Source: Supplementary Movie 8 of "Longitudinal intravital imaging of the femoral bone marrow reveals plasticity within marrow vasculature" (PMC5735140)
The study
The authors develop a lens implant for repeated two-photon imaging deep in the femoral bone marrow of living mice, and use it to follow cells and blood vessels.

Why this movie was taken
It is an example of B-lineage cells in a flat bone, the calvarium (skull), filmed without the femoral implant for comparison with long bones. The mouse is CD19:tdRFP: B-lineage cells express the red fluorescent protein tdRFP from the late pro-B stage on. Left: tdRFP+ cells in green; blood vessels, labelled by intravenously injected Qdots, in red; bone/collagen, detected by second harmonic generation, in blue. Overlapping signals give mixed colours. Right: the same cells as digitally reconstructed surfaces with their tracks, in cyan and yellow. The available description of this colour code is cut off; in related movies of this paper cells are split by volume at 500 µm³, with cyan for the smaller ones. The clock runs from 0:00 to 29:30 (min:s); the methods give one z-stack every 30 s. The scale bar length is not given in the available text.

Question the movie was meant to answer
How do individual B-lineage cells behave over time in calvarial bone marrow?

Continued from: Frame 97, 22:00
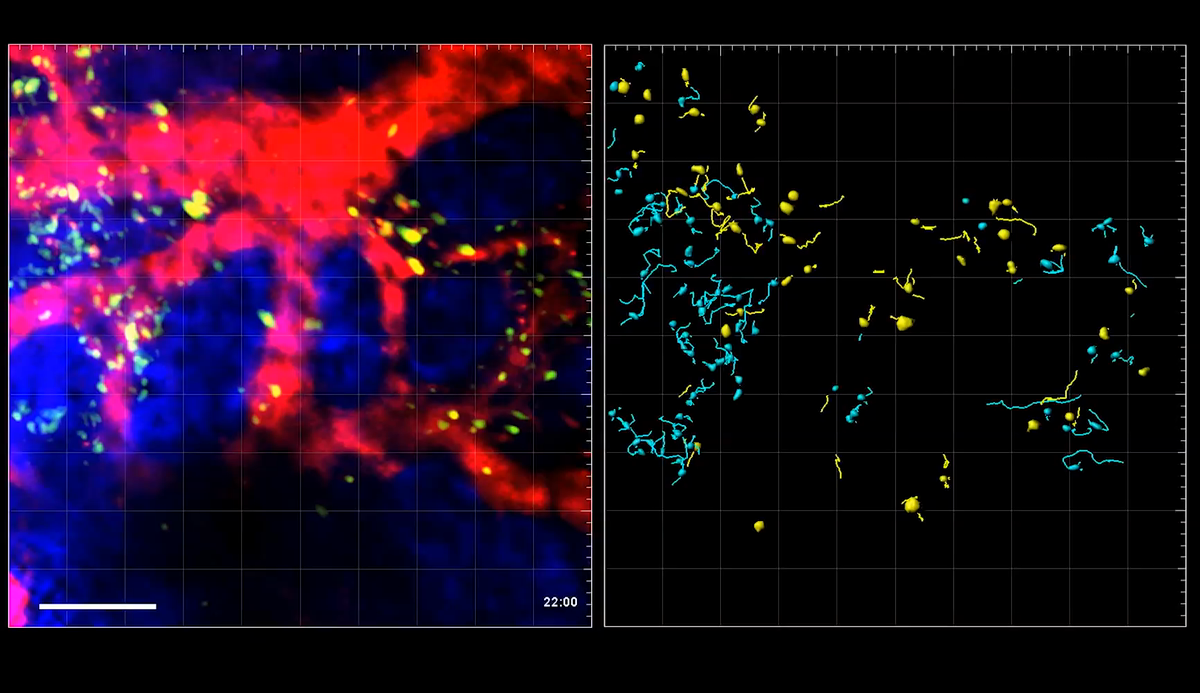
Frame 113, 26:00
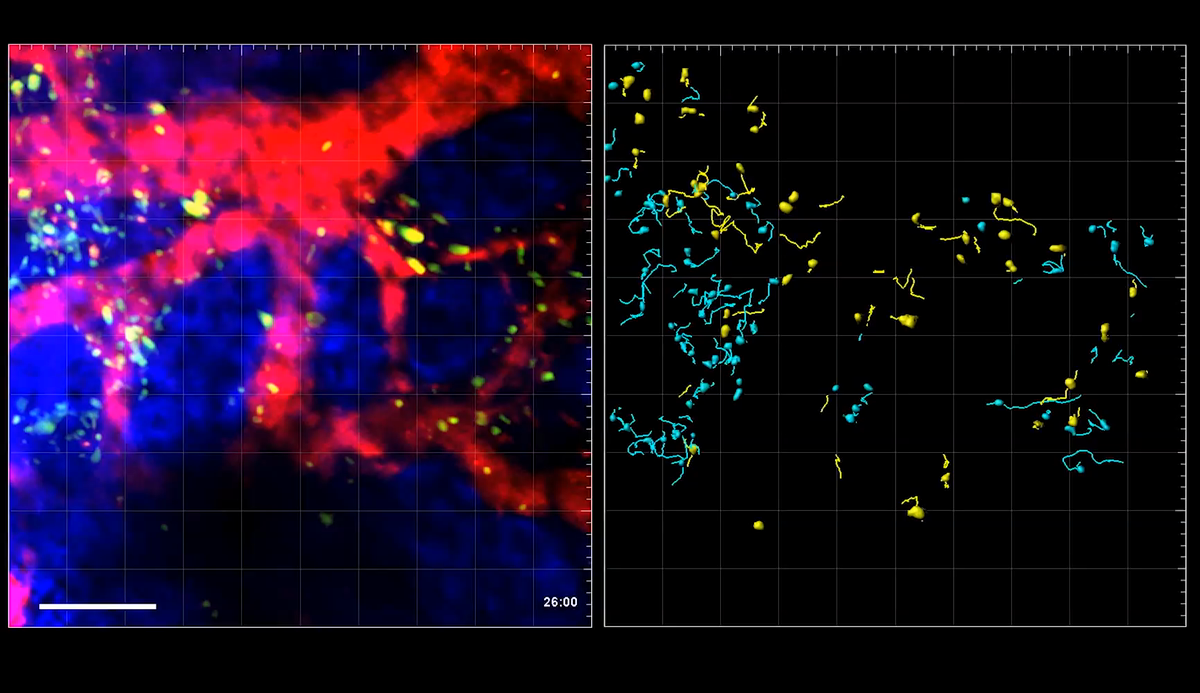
Some B-lineage cells stay held while others, long in place, now let go. At the central branch base, the bright cell present since 21:00 and its smaller neighbour, in place since 8:00, occupy the same spots in every view from 22:00 to 26:00, with a fainter resident below. At 23:00 extra bodies crowd beside them and two more sit higher in the lumen, but by 23:30 these have gone. The held cells could be bound to endothelium by integrins or lie just outside the wall.

By contrast, the elongated cell at the mouth of the narrow branch, in place since 16:30, has left its spot by 23:00, about six minutes after settling, so adhesion there was probably reversible. At the junction in the lower right, a larger reconstructed cell, which had shifted by little more than its own length since the start, moves off along the edge of the right-hand loop vessel after 22:00. A small cell keeps creeping the other way along the lower vessel.

A cell drawn out along the upper central branch at 23:30 suggests it still carries flow despite its weak Qdot signal. Single slanted cells recur over the trunk, probably successive passengers. The large anchored cell holds, while its counterpart on the opposite edge fades without travelling far. Pocket cells reshape and shift locally.

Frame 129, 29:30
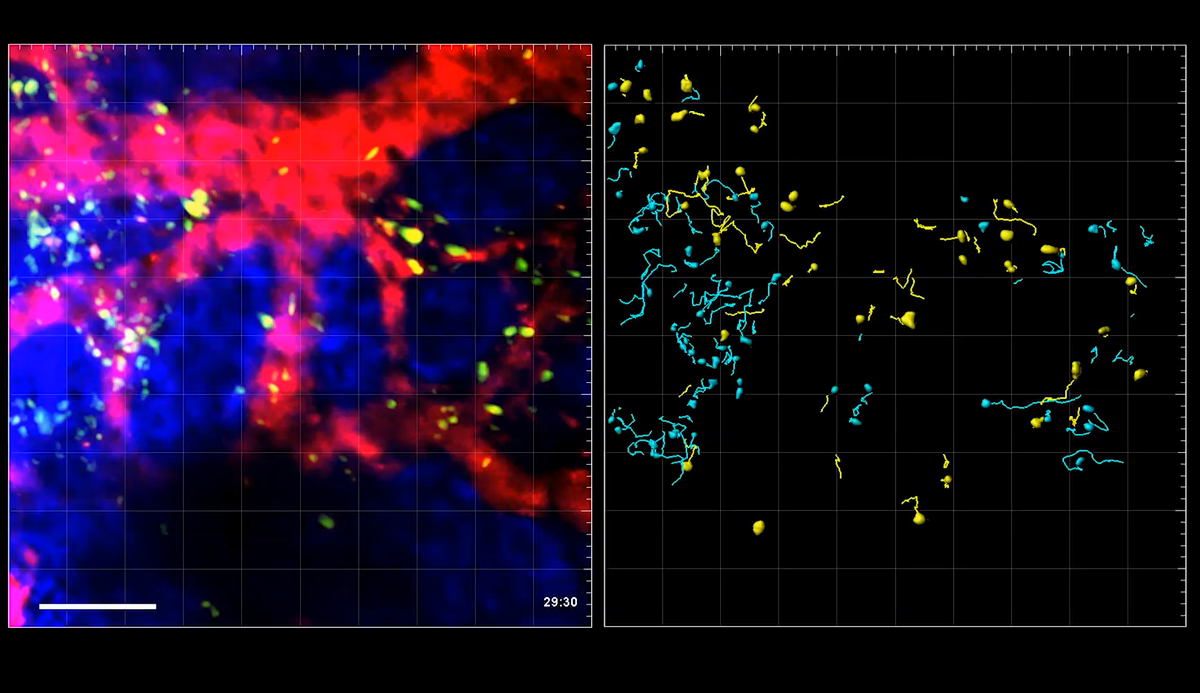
To the end, blood carries B-lineage cells past others that stay put, while one held cell disappears and two crawl. Slanted cells recur over the trunk, most numerous late in this interval, including at 28:30. One appears inside the narrow descending vessel at 29:00 and is gone 30 s later. Elongated cells lie along the upper central branch at 29:00 and 29:30, so that branch probably still conducts flow.

At its base, the bright cell keeps its spot as visitors gather and clear. Its neighbour, held since 8:00, is present at 26:30 but not at 27:00, so it probably detached after more than 18 minutes, unless it left focus; the fainter cell below remains. The large cell high in the central branch and the elongated one on the far wall of the narrow branch's mouth still hold, consistent with adhesion or a position just outside the wall.

In the lower right, the larger cell continues along the edge of the loop vessel by about its own length, and a small cell creeps to the end of a long, fairly straight track beside the lower vessel. Both paths suggest slow crawling guided by vessels. Pocket cells still shuffle locally. B-lineage cells here thus span retention, slow crawling and transport in blood; no wall crossing is clearly seen.

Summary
Calvarial marrow holds B-lineage cells in stromal pockets beside perfused vessels, while blood carries others through. In mouse marrow generally, B-lineage cell movement depends on α4β1 integrin binding VCAM-1, and immature B cells are held for a time inside sinusoids before leaving (PMC4537204). Here, three behaviours run side by side from 0:00 to 29:30. Some cells stay, notably the large one high in the central branch, which reshapes and shifts by less than its own width. Others crawl slowly: about half of the surfaces followed for ten minutes or more never strayed beyond roughly one small-cell width, and about a tenth went some three widths. Inside vessels, cells appear and vanish within one or a few 30 s intervals, too fast for likely wall crossing. Cells also switch: one arrives at the central branch base at 8:00 and stays until 26:30, and one settles at the mouth of the narrow branch at 16:30 and has left that spot by 23:00. The vessel network keeps its layout, but Qdot signal falls gradually everywhere as the bone's collagen signal rises, probably through tracer loss or focal drift.

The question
The movie answers this partly. Individual B-lineage cells behave differently: some stay put, some crawl within a neighbourhood, and some travel in blood. Retention is clearest in the large central-branch cell, present throughout. Local crawling shows in the winding tracks of the left pockets. Longer paths follow vessels in the lower right, where a small cell crosses many cell widths over the recording and a larger one leaves its junction after 22:00. Transit is best supported at 4:30 to 6:00 in the central branch and at 0:00, 1:00 and 18:30 to 19:00 in the narrow one. Absolute speeds need the scale, 30 s sampling cannot follow flowing cells, and the tracks mostly omit them. Developmental stage, wall crossing and comparison with femur remain unresolved.

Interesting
First, circulating cells pass unevenly. In the lower central branch the number of visitors varies no more than random arrivals would, so the cluster at 4:30 to 5:00 may be chance. The narrow branch looks more clumped: files at 0:00, 1:00 and 18:30, with long gaps. One slow cell caught at several depths could mimic a file. Confidence is moderate; fast single-plane imaging with labelled red cells would separate flow from cell supply.

Second, some passing cells seem to arrest for minutes and then leave: more than 18 minutes at the central branch base and about six at the narrow branch's mouth. A bright cell at the base holds from 21:00 to the end. Slow flow or adhesive endothelium could favour this, and sinusoidal retention of immature B cells is a possible counterpart, but cells just outside the wall would look similar. Confidence is moderate for the holding times, low for the cause; endothelial labelling, flow mapping and VLA-4 or VCAM-1 blockade would test it.

Third, the two classes of reconstructed cells move about equally: those drawn larger stray as far as the smaller ones, and each class contains both stationary and wandering cells. If the split is at 500 µm³, volume alone does not predict mobility here. In tibia of the same reporter line, larger cells taken as plasma cells moved somewhat less on average, yet included a motile group (PMC11466647). Brightness affects apparent volume and the colour key is incomplete, so confidence is moderate in the pattern and low in identity. CD138 and IgM staining of the same cells would test it.

